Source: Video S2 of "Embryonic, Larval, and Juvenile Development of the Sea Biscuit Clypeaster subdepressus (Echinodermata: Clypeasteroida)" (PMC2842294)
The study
The authors collect adult sea biscuits off São Sebastião, Brazil, obtain gametes, raise the embryos in the laboratory, and describe development from fertilization through larva and metamorphosis to the juvenile.

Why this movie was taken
It is part of the description of spawning in adults. It films an adult male close up at the apex, where the animal has five gonopores. At the end of each gonoduct there is one long main genital papilla (2-3 mm) and up to three shorter accessory papillae. The text cites the movie in its account of spawning induced by injecting KCl into the body cavity, so the male was probably induced, though the caption does not say so. There is no fluorescent marker or genetic change; colours are natural. It appears to be a single view. The first and last frames are very dark, perhaps from a fade in and out. Time interval, playback speed and scale are not given.

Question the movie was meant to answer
How do the main and accessory papillae of a male behave during spawning, and what, if anything, comes out of each and how strongly?

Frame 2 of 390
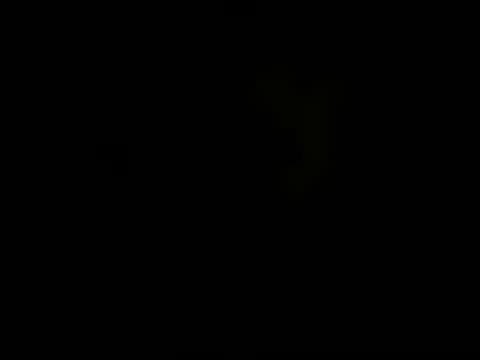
The male sea biscuit releases sperm through the apex of its test, where five gonoducts, one from each gonad, open at gonopores. Each duct ends in a soft main papilla 2-3 mm long, with up to three shorter accessory papillae beside it. In sea urchins generally, injected KCl depolarises the muscle in the gonad wall, so the gonads contract and squeeze semen out along the ducts. That semen is dense and pale, and its sperm stay nearly immotile until seawater dilutes them and raises their internal pH, so the first outflow should move by pressure from the animal rather than by swimming. A long papilla probably lifts the semen above the spines and the slow water next to the test, helping it disperse. The open question is whether the accessory papillae also carry sperm, and whether they expel it as forcefully as the main one.

The animal's state cannot yet be judged, because the frame is almost black, probably from a fade-in. Only its most reflective material registers, as a forked, pale patch near the apex. This could be semen already released, the papillae themselves or other pale surface tissue, and a single frame cannot show whether anything is flowing.

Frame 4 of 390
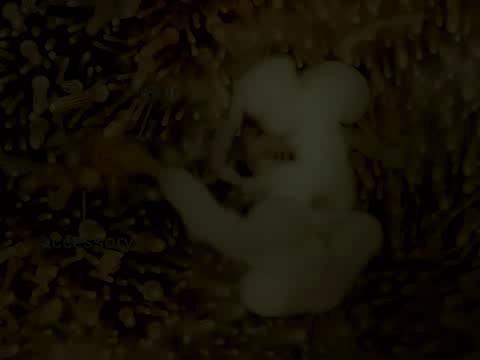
The male is already spawning when the scene becomes visible: dense semen lies over the spines at the apex, so the forked patch noted earlier was mostly released semen. Its sudden appearance is the fade-in, not a burst of release. A brownish, tapering papilla, probably the main one, points into a thick pale column that leads to a mass of rounded lobes. The semen holds together as ropes and lobes instead of spreading into a haze, as expected if densely packed sperm leave under duct pressure faster than seawater can disperse them. Sperm inside such a mass are probably still little diluted, with activation beginning at its edges.

A label marks an accessory papilla beside the presumed main one, but no comparable thick column can be traced from it. A thinner pale strand curves near the main mass; its source is unclear and could be another papilla or a drawn-out fold of the same semen. Flow rate cannot be judged yet.

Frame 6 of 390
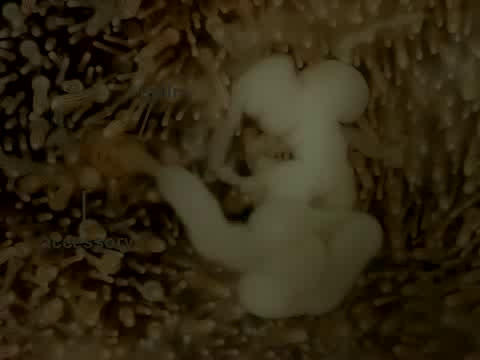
The male is probably still pushing semen out through the main papilla, because the column just beyond its tip changes shape while the distant lobes barely move. The column bends more sharply where it meets the accumulated semen, and the gap on its inner side becomes wider and rounder. This fits a dense stream driven from behind by duct pressure and buckling as it runs into slower material, which would also explain how the folds and lobes form. Local water movement could bend it too, so this is not yet a measure of flow. The overall brightening is still the fade-in.

The papilla itself holds its position with no visible pulsing, so the drive probably comes from the gonad rather than from papilla movement. The label emerging above it appears to read "main", which supports the earlier identification. The labelled accessory papilla still shows no traceable outflow, and the source of the thin strand remains unclear.

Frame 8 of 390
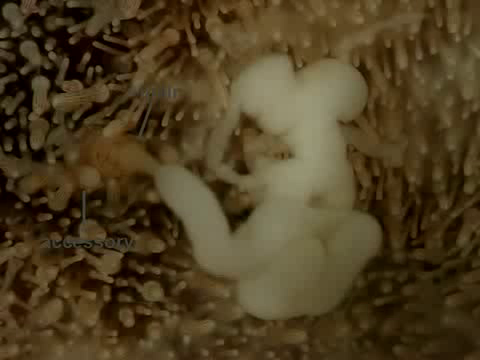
The male keeps feeding semen through the main papilla, and the new stream is folding against what it has already shed. The rounded inner side of the bend tightens steadily into a deep, sharp V, while the limb between papilla tip and bend lengthens and the elbow pushes outward beside the lower lobe. Because the papilla and the upper lobes stay put, a general water current is a poor explanation. Pressure from behind against slow, cohesive semen fits better, much as a viscous thread folds when its front is blocked. The lobes in the pile are therefore probably earlier folds that have settled together.

The column stays thick and sharp-edged right from the papilla tip, so little dilution is happening there, and most sperm inside are probably still quiescent. The change is smooth, with no visible pulse, though the interval is too short to exclude slow contractions of the gonad. The labelled accessory papilla shows no outflow, and the thin strand barely changes, giving no sign of comparable flow.

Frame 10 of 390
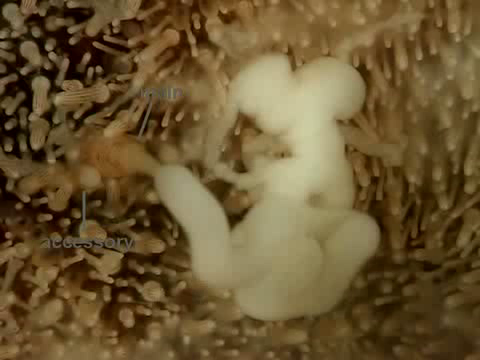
The main papilla is still delivering semen, and the stream's newest bend is now closing into a complete fold. The limb leaving the tip has swung steeper and its elbow has moved farther out along the pile. The V has become a narrow cleft above a seam where the limb lies against older semen. The seam stays visible, so the two surfaces touch without blending, as expected of a dense, cohesive suspension. Sperm trapped between folds probably meet seawater later than those on the outside.

The settled lobes also shift very slightly toward the papilla while the spines stay put. Slow drift or relaxation of the pile may therefore help close the fold, which softens my earlier claim that only pressure from behind was at work. Still, the elbow moves much more than the lobes, so continued extrusion remains the better explanation.

The papilla tip shows no pulsing, and no outflow is traceable from the labelled accessory papilla.

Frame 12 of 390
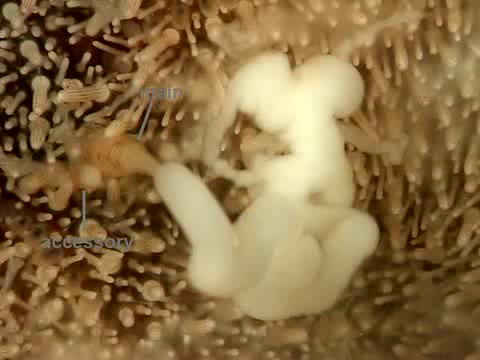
The male's continued outflow is now turning the newest fold into a lobe. The limb leaving the main papilla has straightened, and its far end has swelled from a smooth elbow into a rounded bulb, with a slight notch where limb meets bulb. The bulb also reaches a little farther out over the spines, while the cleft beside the limb closes further from its base. This supports the earlier idea that the older lobes are settled folds: semen arriving from behind probably piles up at the bend faster than it can slide away, so the bend bulges. The intact seam and crisp outline still show little mixing with seawater.

The older lobes again creep slightly, less than the bulb changes, so relaxation of the pile contributes at most a little. The label now clearly reads "main". That papilla remains still. The accessory papilla is a short stalk at its base with the same pigment, and the label points to a pale, rounded bead at the stalk's tip. The bead could be semen held at the opening or pale tissue of the tip itself; no stream leaves it. The thin strand is essentially unchanged.

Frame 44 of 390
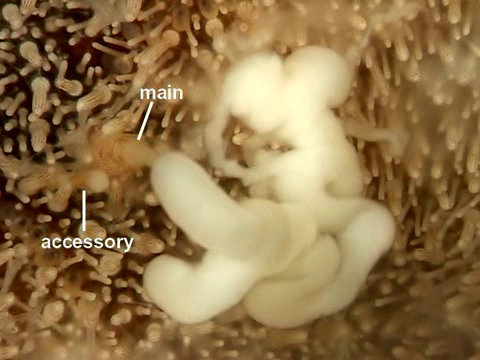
The male keeps extruding semen steadily through the main papilla, and the stream has now folded a second time, in the opposite direction. First the bulb is pushed outward over the spines and becomes a hooked lobe. Then the straight limb behind it buckles toward the pile, and this new bend advances until it overlies older semen, leaving a zigzag. Reversing folds are what a viscous thread makes when fed against its own slow pile. So the bulb was probably a fold apex being pushed out more than a swelling, as I suggested earlier.

Older lobes shift too, with the farthest lower one displaced away from the papilla, probably shoved by the added volume. The column leaving the tip is thicker, which could mean more output or a slower, piling stream. The main papilla's exposed length looks about a tenth shorter, perhaps by tilting, but it does not pulse. Outlines stay sharp, so dilution remains slight. The accessory papilla swings a little toward the main one, carrying its pale bead at the tip; no stream leaves it, and the bead's size has not clearly changed.

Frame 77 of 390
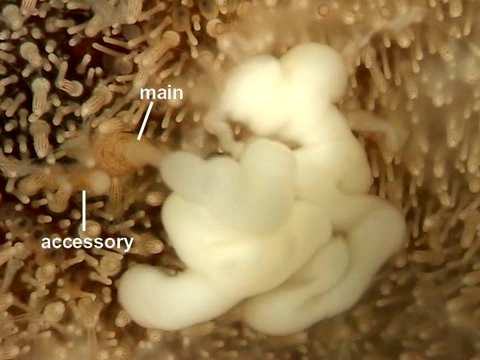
The male keeps up a steady outflow through the main papilla, and the stream now folds almost at the papilla's mouth. The zigzag limb bows outward over the spines, then kinks near the tip. The fresh stream next runs toward the older pile, bends into a lobe that presses against it, and finally a second, smaller lobe rises between that one and the tip. Closer, shorter folds are expected when the pile has backed up to the outlet, leaving little free stream to bend.

The added volume shoves older semen aside: the hooked lobe slides farther out over the spines, and the lobe on the far side shifts away from the papilla. Seams between the newest folds persist, so mixing remains slight.

The column at the tip is now narrower, so its earlier thickening was probably piling rather than a lasting rise in output. The thin strand is pushed and curled by the advancing lobe, suggesting a passive thread of semen. The main papilla barely moves. The accessory papilla sends out no stream, and the pale bead at its tip stays about the same size, so any release through it is very slow.

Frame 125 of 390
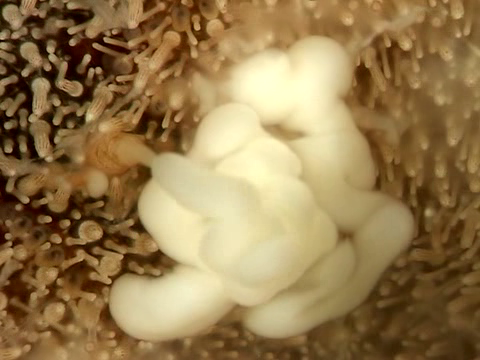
The male keeps semen coming steadily through the main papilla, and the stream has climbed onto the pile, folding repeatedly on top of it. It first runs nearly straight over older semen, then buckles into a V, hooks back, straightens and hooks again. This recurring back-and-forth suggests a sustained feed against a slow, cohesive base. Climbing also restores a longer free limb, so the short folds I attributed to a backed-up outlet were only a passing stage.

Each new fold is soon overrun and joins the pile, which widens: one lobe bulges toward the papilla, another rises on the far side, and the hooked lobe slides farther over the spines. Seams persist, so most sperm probably remain packed and little diluted. The duller fresh stream need not be thinner semen; height and lighting could explain it.

The advancing lobe has overrun or displaced the thin strand, consistent with passive material. The main papilla's tip is nudged back slightly without pulsing. The accessory papilla still forms no stream, but the pale bead at its tip has begun to enlarge, to roughly a tenth wider, while neighbouring spine tips keep their size. That would fit semen oozing out slowly and clinging there, though swelling of the tip itself is possible.

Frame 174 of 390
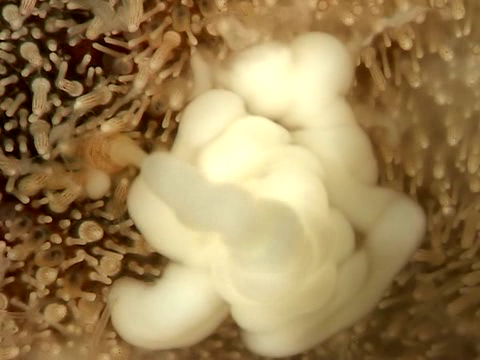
The male keeps a sustained outflow through the main papilla, and the stream goes through between one and two more back-and-forth folds on top of the pile. The stream sweeps toward the far side, hooks into a rounded fold, then buckles the other way. The new limb advances over that fold and finally swings back to the far side, while a fresh bulge begins close to the outlet. The column keeps a similar thickness, with no visible surge or pause, so the rhythm probably comes from viscous folding rather than pulses of the gonad.

Each overrun fold slides outward from the feeding point. The central lobes fan out, the lower and far-side lobes spread over more spines, and the farthest upper lobes barely move. Duller folds brighten as they leave the crown, which favours height and lighting over thinner semen. Seams persist, so mixing still seems slight.

The swelling lobe probably nudges the main papilla's tip back a little further. The bead on the accessory papilla grows by about another tenth in width, keeping its smooth, rounded outline and pale tone. It is probably semen being pushed out very slowly and held at the opening, in contrast to the main papilla's continuous stream.

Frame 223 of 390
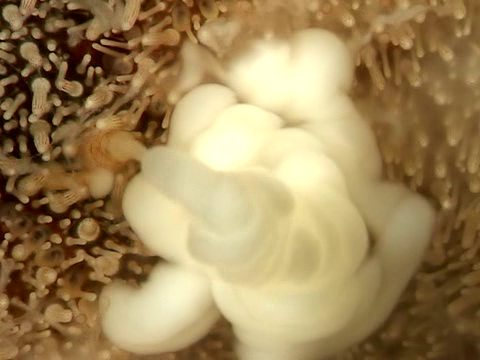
The male is still driving semen steadily through the main papilla, and the stream now folds in shorter, tighter turns. The long limb first bulges toward the near side, then hooks. A broad lobe swells on the opposite side, and the stream finally turns back under a curved seam that could be a fold or part of a coil. The free limb is shorter than at the start, probably because the crown has built up and blocks the stream sooner. This resembles the earlier backed-up stage, so it need not mean higher output.

Spent folds slide away from the papilla and leave nested ridges, a record of successive turns carried outward by newer semen. The hooked lobe and far-side lobe spread over more spines, and the near-tip lobe bulges outward. The ridges blur but persist, so packing probably still outpaces dilution.

The main papilla shifts only slightly without pulsing, consistent with pressure from the gonad. The accessory papilla keeps its enlarged bead, which neither grows clearly nor falls away here. Semen that cohesive could cling to the opening, so a slow or intermittent release would leave a bead and no stream.

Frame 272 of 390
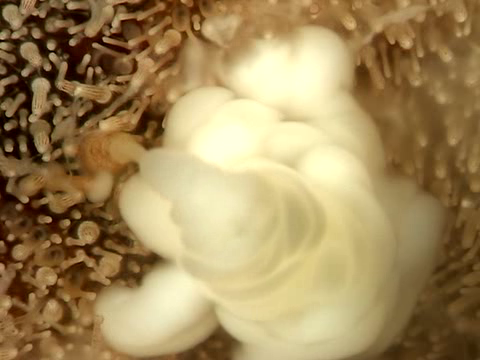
The male keeps semen flowing through the main papilla, and the stream now winds into compact, rounded turns on the crown. The fresh limb bulges close to the outlet and bends sharply down across the crown. It then curls back over a small hollow, which closes, leaving a broad lobe ringed by curved seams. This strengthens the case for partial coiling as well as side-to-side folding; a viscous thread can do both, so the switch need not mean a change in gonad pressure.

Each turn pushes its predecessors outward. The nested ridges spread away from the papilla, and the expanding pile closes the cleft beside the far-side lobe. An older hollow among the ridges moves outward and fades, probably as soft folds settle together. The far-side lobe's outline softens, which could be early dilution or simply loss of focus.

The main papilla shows no clear pulsing. The bead on the accessory papilla enlarges again by somewhat less than a tenth in width and sags into an egg shape, as a drop of soft material would. It is now about a third wider than when the stream first piled up beside it, which makes slow release of semen the likeliest reading, though no stream forms.

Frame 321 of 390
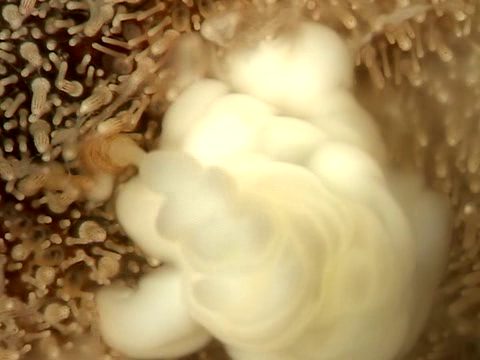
The male keeps pushing semen out through the main papilla, and the stream now folds in somewhat shorter, more frequent turns. The limb first stretches down over the crown, then buckles close to the outlet. It straightens once more, bulges toward the far side and finally kicks out toward the near side. That is roughly three bends toward the near side where a similar interval earlier held about two. A viscous thread folds faster when its free length is shorter, so the quicker rhythm need not mean stronger gonad contraction. The alternating kinks also favour side-to-side folding here over the coiling I suggested.

Spent turns move away from the papilla as a stack of lobes, while the nested ridges spread and fade, probably as soft folds settle together. The hooked lobe has nearly stopped sliding, and the crown encroaches on its base.

A few nearby spines tilt, probably through their own muscles, but the main papilla does not pulse. The accessory papilla's bead stays about the same size, with pigmented tissue now overlapping part of it. A faint pale wisp appears beneath it late in the interval; this could be a tube foot or a shred of semen, so it does not show that the bead has shed anything.

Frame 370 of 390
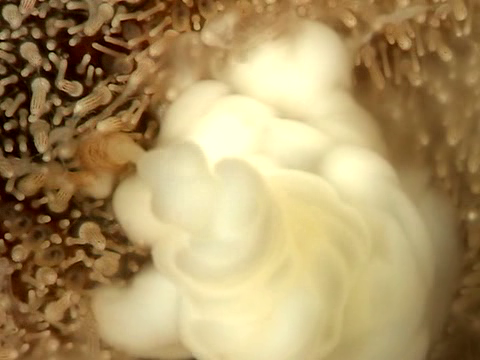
The male sustains a strong outflow through the main papilla almost to the end of the movie, and the stream's folding again changes scale. At first, short turns stack tightly near the outlet, their edges showing as closely spaced ridges. A broader lobe then swells toward the far side and curls into a hook, while the fresh limb bulges beside it across a deep cleft. The turns therefore do not simply get shorter as the pile grows; fold size probably depends on how much free stream the shifting crown leaves.

Older ridges move outward and flatten, and the far-side edge spreads over more spines. The hooked lobe also moves slightly farther out as the crown covers its base, so it had not settled as I suggested. Its softer outline could be early dilution or loss of focus.

The main papilla stays still, consistent with gonad pressure as the drive. The accessory papilla still holds its enlarged pale bead and forms no stream. The heap from the main papilla has meanwhile gained more than a hundred times as much visible area as the bead has, so release through the accessory opening, if the bead is semen, is far weaker.

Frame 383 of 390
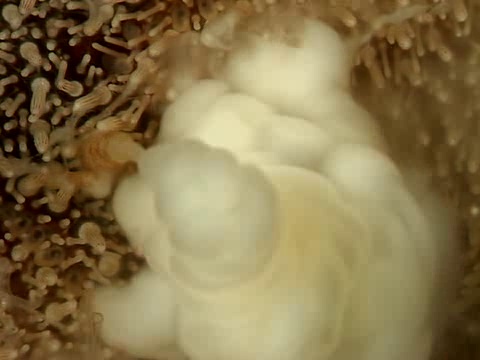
The male is still pushing semen through the main papilla as the movie fades out, so spawning outlasts the recording. The fresh limb swells and advances over the hooked fold beside it, and the cleft between them shallows from a deep slot to a notch. The limb also spreads down over the crescent-shaped fold below, so that the newest turns form one rounded mass. The older lobes hardly move over this short interval, which points to local feeding from the outlet and not to drift of the whole pile. The cleft closes because the folds press together; the final loss of seams and the dimming come from the fade and compression, and are not evidence of dilution.

The main papilla stays nearly still here, so the stream is probably driven by sustained gonad contraction and not by movement of the papilla. The accessory papilla keeps its rounded pale bead at the tip. No stream leaves it, so if the bead is semen, release there is a slow ooze beside the main papilla's steady column.

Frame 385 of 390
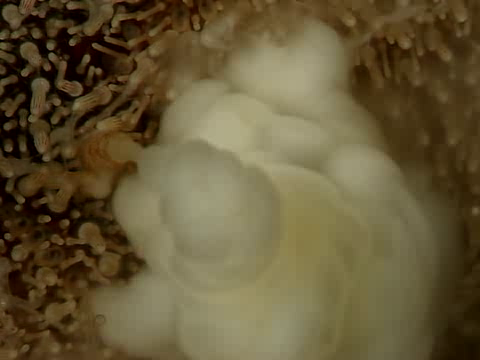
The male is still feeding semen through the main papilla as the picture dims. Over these two frames the newest rounded mass moves away from the papilla and spreads over the yellowish older semen, its near margin shifting the same way, while the limb behind it stays continuous with the papilla's mouth. The older lobes and the spines hold their places, so the advance comes from fresh semen pushing from behind and not from drift of the whole pile. The step is at least as large as those just before the fade, so there is no sign that release is slowing.

The main papilla neither pulses nor retracts, and no stream leaves the accessory papilla, whose pale bead is still in place. The dimming affects semen and spines alike, so it is the fade-out and does not show that the semen is dispersing.

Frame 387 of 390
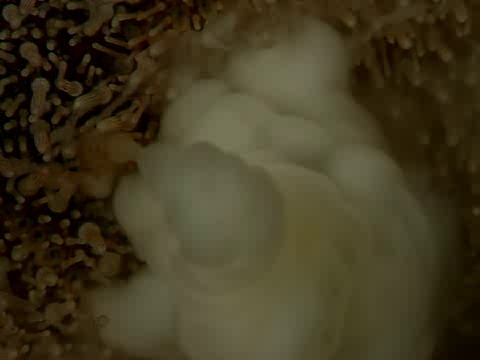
The male is still delivering semen through the main papilla, even though the light is failing. The newest rounded mass stays continuous with the papilla's mouth and keeps advancing over the older semen in the direction seen just before, with no sign of slowing. The surrounding lobes and the spines hold their places, so the movement is local to the fed mass and comes from pressure behind it. So short an interval cannot show whether the gonad's drive is changing.

The main papilla neither retracts nor visibly pulses. No stream can be seen from the accessory papilla, though any slow growth of its bead would now be undetectable. Seams fade along with everything else as the picture darkens, so their loss says nothing about sperm dispersing. Spawning is apparently unfinished.

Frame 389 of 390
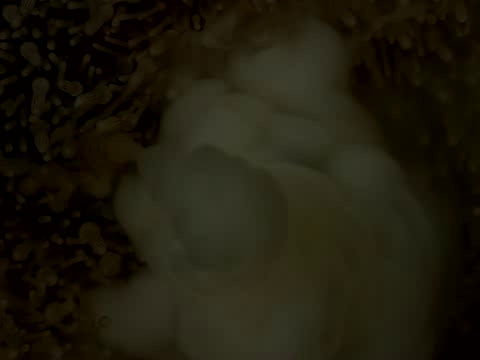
The male's spawning continues as the picture goes nearly black. The newest rounded mass stays joined to the main papilla's mouth and moves a little farther outward in the same direction as before, while the older lobes and spines hold their places. Feeding from the outlet is therefore still probable, but the fade hides too much to judge dispersal.

Taken together, the movie shows the main papilla delivering a thick, cohesive stream without visible pulsing, so sustained gonad pressure is the likeliest drive. The semen repeatedly folds and piles up, which should keep most sperm packed and little activated until seawater reaches them. The labelled accessory papilla never forms a stream, but the pale bead at its tip grew about a third wider in the well-lit part, probably semen emerging very slowly and clinging there. Swelling of the tip itself cannot be excluded, nor can the behaviour of accessory papillae at the other gonopores be judged from this view.

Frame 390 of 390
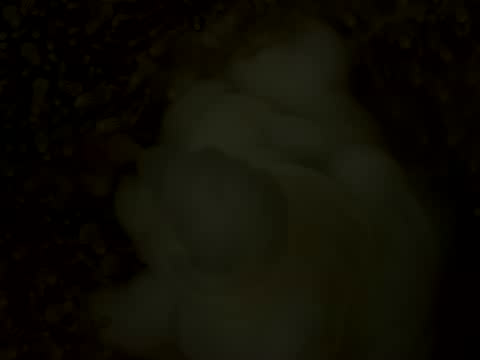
The male's spawning shows no visible change in this last frame. The newest rounded mass, the older lobes, the main papilla and the spines all keep their positions while the fade removes most of the remaining light. The semen still forms one coherent heap joined to the main papilla's mouth, so nothing suggests that the stream has detached or the papilla has withdrawn. A single frame step is too short, and the picture too dark, to show whether semen is still arriving.

The recording therefore ends without showing the end of release. How long the gonad can sustain its output, and when seawater finally breaks up the heap and activates the packed sperm, lie outside this movie. The accessory papilla and its bead can no longer be judged in this light, so the better-lit frames remain the evidence for what it releases.

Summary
The male sends semen from a gonad along its gonoduct and out through a soft main papilla at the apex. Dense semen already lies over the spines when the scene becomes visible (frame 4). By frame 12 the outgoing stream is a thick, sharp-edged column folding against older semen. It reverses into a zigzag by frame 44 and folds almost at the papilla's mouth by frame 77. From frames 125 to 174 it climbs the pile and folds back and forth on top, then in shorter turns through frame 321. A broad new mass forms by frame 383 and is still advancing as the picture fades (frames 383-389). New folds push older ones outward, so the heap spreads over the spines while many seams persist. Meanwhile a pale bead on the labelled accessory papilla slowly enlarges (frames 80-270). Without visible pulsing, sustained gonad pressure is the likeliest drive, probably after KCl injection. In another sea urchin, sperm stay quiescent in undiluted seminal fluid and become motile after dilution raises their internal pH (PMC12867704), so most sperm here are probably inactive.

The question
The main papilla clearly releases a thick, cohesive, sustained stream of semen (frames 12-383), enough to build a large heap. It does not pulse visibly, though its tip shifts back and its exposed length falls by about a fifth by frame 180, then holds. The labelled accessory papilla is a short pigmented stalk with a pale, rounded bead at its tip. It never forms a stream, but the bead becomes about a third wider between frames 40 and 270, while a nearby spine tip keeps its size. The likeliest reading is a weak, slow release of semen that clings to the opening; swelling of the tip is the main alternative. The heap gained more than a hundred times as much visible area as the bead, so the accessory output is far smaller. Without time or scale, absolute output cannot be measured, and only one gonopore is shown clearly.

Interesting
First, the same gonoduct seems to feed two very unequal outlets: a forceful column and a slowly growing bead. Probably the accessory duct is narrower or partly closed, but the movie does not show this. The growth is clear; that the bead is semen is moderately likely. Sampling it for sperm, and sectioning both papillae to compare their ducts, would test this.

Second, the main papilla's exposed part shortens by about a fifth. It may contract and help set the outlet's width, or the growing heap may tilt or cover it. The creases at its base do not decide this, since they are present from the start and a spawning female in a companion movie has similar ones. Muscle staining, and filming from the side with the semen removed, would separate these.

Third, semen folds and piles up instead of dispersing, which could delay sperm activation until water movement breaks up the heap. The cohesion is clear, but the benefit is a guess, and still water may exaggerate it. Natural and KCl-induced spawning could be compared under different flows, measuring sperm motility at the heap's edge and centre.

